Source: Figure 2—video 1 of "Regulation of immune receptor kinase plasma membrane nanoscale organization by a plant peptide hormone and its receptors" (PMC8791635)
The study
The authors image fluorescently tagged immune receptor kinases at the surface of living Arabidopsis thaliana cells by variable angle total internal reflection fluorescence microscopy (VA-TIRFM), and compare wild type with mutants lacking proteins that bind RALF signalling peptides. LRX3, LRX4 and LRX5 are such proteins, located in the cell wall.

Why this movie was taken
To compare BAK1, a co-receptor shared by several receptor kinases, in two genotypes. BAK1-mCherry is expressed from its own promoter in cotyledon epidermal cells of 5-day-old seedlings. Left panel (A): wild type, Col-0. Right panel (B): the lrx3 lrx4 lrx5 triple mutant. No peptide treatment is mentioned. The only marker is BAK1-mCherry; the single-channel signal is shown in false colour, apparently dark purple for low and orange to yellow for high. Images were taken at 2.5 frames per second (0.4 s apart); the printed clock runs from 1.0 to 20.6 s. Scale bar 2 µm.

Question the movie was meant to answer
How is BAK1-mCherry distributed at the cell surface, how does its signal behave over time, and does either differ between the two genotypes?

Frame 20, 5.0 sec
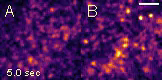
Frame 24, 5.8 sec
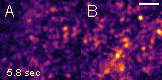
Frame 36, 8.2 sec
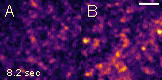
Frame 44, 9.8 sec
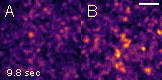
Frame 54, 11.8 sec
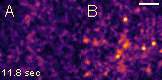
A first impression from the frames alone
One fixed BAK1 site becomes the brightest spot in the panel while average signal falls. Seen: BAK1 is weak or loosely spread near this site in early frames, forms a recognisable focus around 4.2 s and 6.6 to 13 s, is a close pair at 16.2 s and intense at 17.0 s. It is empty at 17.8 s, then back in place at 18.2 s and bright to the end. The notes describe episodes, but together they look like one site maturing over about 15 s. Established: bleaching cannot raise signal, and average signal fell about 13% in this panel. Inference: a docking or sorting site may receive successively BAK1-richer carriers, or a cluster may grow there. The gap at 17.8 s favours replacement or depth change over smooth growth.

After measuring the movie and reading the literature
One fixed BAK1 spot brightens while field dims
In one plant cell lacking three wall proteins, a single fixed spot of the immune co-receptor BAK1 went from unremarkable to the brightest in view over 20 seconds, vanishing for two images and returning to the same place, but the cause is untested and the rise came in shifts rather than steadily.

What cannot be tested comes first. There is one colour, one lrx3/4/5 cell, and processed, colour-mapped video. No membrane, endosome, exocyst or clathrin marker exists, so the cause of the brightening is open.

BAK1 is a co-receptor shared by plant immune receptors. One spot, of 27 bright sites in this mutant panel, ranked 29th and 43rd in the first two images and first in all seven images from 18.2 s. Its locally corrected signal doubled between the first and last ten images, from 64 to 136, while the panel mean fell 11%. Its centre was the same before and after a two-image disappearance to within 0.02 µm. The disappearance was local, since other structures stayed sharp. So the observation stands, for one site.

The maturation reading is weaker. Between 9.8 and 17.0 s there is no trend, and between 2.2 and 9.4 s only a weak one. The whole-run trend has p of 0.0014 to 0.003 against autocorrelated noise, which becomes 0.04 to 0.08 once the choice among 27 sites is counted. A straight ramp fits slightly better than flat levels, but the drop to about a quarter of the signal and full return is not growth by addition. The integrated signal rose less than the peak, the spot narrowed, the surroundings rose slightly, and the last images may be clipped.

Strong risers are rare: 3 of 160 bright sites in six BAK1 panels, against 16 strong fallers. The other two are in one RALF23-treated wild-type panel. The clearer of these moved 0.12 µm during its climb and ended clipped, so it may be two neighbours; the other is not significant. None of 34 untreated wild-type or 60 fer-4 sites rose strongly, numbers too small for a genotype or treatment effect. Some FER-GFP sites also rise.

The paper's lrx3/4/5 kymograph already shows fixed streaks that start, stop and flicker, and its text calls BAK1 more static there. Immobile BAK1 nanoclusters were described in roots (PMC5256950). What is left as new is one trace that ends brightest.

I put a fixed site with shifting BAK1 content at about 45%, depth change of a held carrier at 30%, chance fluctuation at 20%, and imaging artefact at 5%. This is a confirmed but single event of a kind the paper already plots, and of low interest without more cells and a second marker.

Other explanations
1. Depth change of one BAK1-rich vesicle or endosome held under the membrane, about 30%. For: evanescent excitation makes brightness depend on depth; the spot sharpens as it brightens; a short retreat gives the gap naturally; endosomal and TGN markers are visible in such imaging of roots (PMC5256950). Against: return within 0.02 µm; no axial or endosome marker, so untested.
2. Chance: a fluctuating or blinking site, noticed because it ended bright, about 20%. For: 0.04-0.08 after correction for 27 sites; no trend from 9.8 to 17.0 s; fallers outnumber strong risers 16 to 3. Against: it ranks 1 in all seven last images, and many molecules blinking independently would not drop together.
3. Successive carriers docking (first reader), a form of the best explanation. For: a second spot beside it at 15.8-16.2 s and the gap. Against: nothing is seen approaching before 18.2 s; arrival within one 0.4 s interval cannot be seen.
4. Drift, focus, scaling or membrane approach, about 5%. Against: fixed centroid, local gap, annulus up only 4 units, panel falling. For: annulus does rise slightly, and images were background-subtracted and smoothed, which could hide broad membrane movement.

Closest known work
Nearest: PMC8791635 (source, opened): the same movie. Same: static BAK1 foci in lrx3/4/5 and kymograph streaks that switch on and off. Left as new: only the trace of one site that ends brightest.
PMC5256950 (opened, passages): BAK1-mCherry nanoclusters in roots, described as largely immobile. No growth of single clusters in passages read.
PMC13534476 (opened, passages): BAK1 mobility and cluster size by sptPALM in hir2 mutants; not growth at one site.
PMC11268883 (opened, passages): FLS2 lifetimes over 20 s by VA-TIRFM; another receptor, dwell times.
PMC5401915 (opened, passages): clathrin light chain rises gradually at an endocytic site then falls quickly in root TIRF; a coat protein, and here the signal comes back.
PMC5383397 (abstract only): FLS2 and BRI1 nanoclusters.

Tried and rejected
Whole-field defocus in the gap: rejected. Drift: rejected. Membrane approach: not supported, though the annulus rises 4 units.
Smooth ramp: preferred by BIC over up to 5 flat levels with the gap removed, but absent from 9.8 to 17.0 s. Not settled.
The RALF23 site (21,43) as a clean repeat: weakened. Its centroid moves 0.12 µm, from x 101.4 to 102.6, and its end is heavily clipped (72 pixel counts at or above 250), so two neighbours may be involved. The other RALF23 riser (52,63) has AR(1) p = 0.08.
Phase-randomised p = 0: unsuited to trends, not used.
Off-and-return events: 2 in the main lrx3/4/5 panel including this one, 4 in Col-0 + RALF23, 2 in fer-4 + RALF23, 0 in both Col-0 panels and fer-4; the threshold favours bright panels.
Inferno inversion of the FER-GFP movie was invalid and was redone on luminance.
My first version of this report called the movie's second site a strong counterpart and gave chance 5%; both are corrected here.

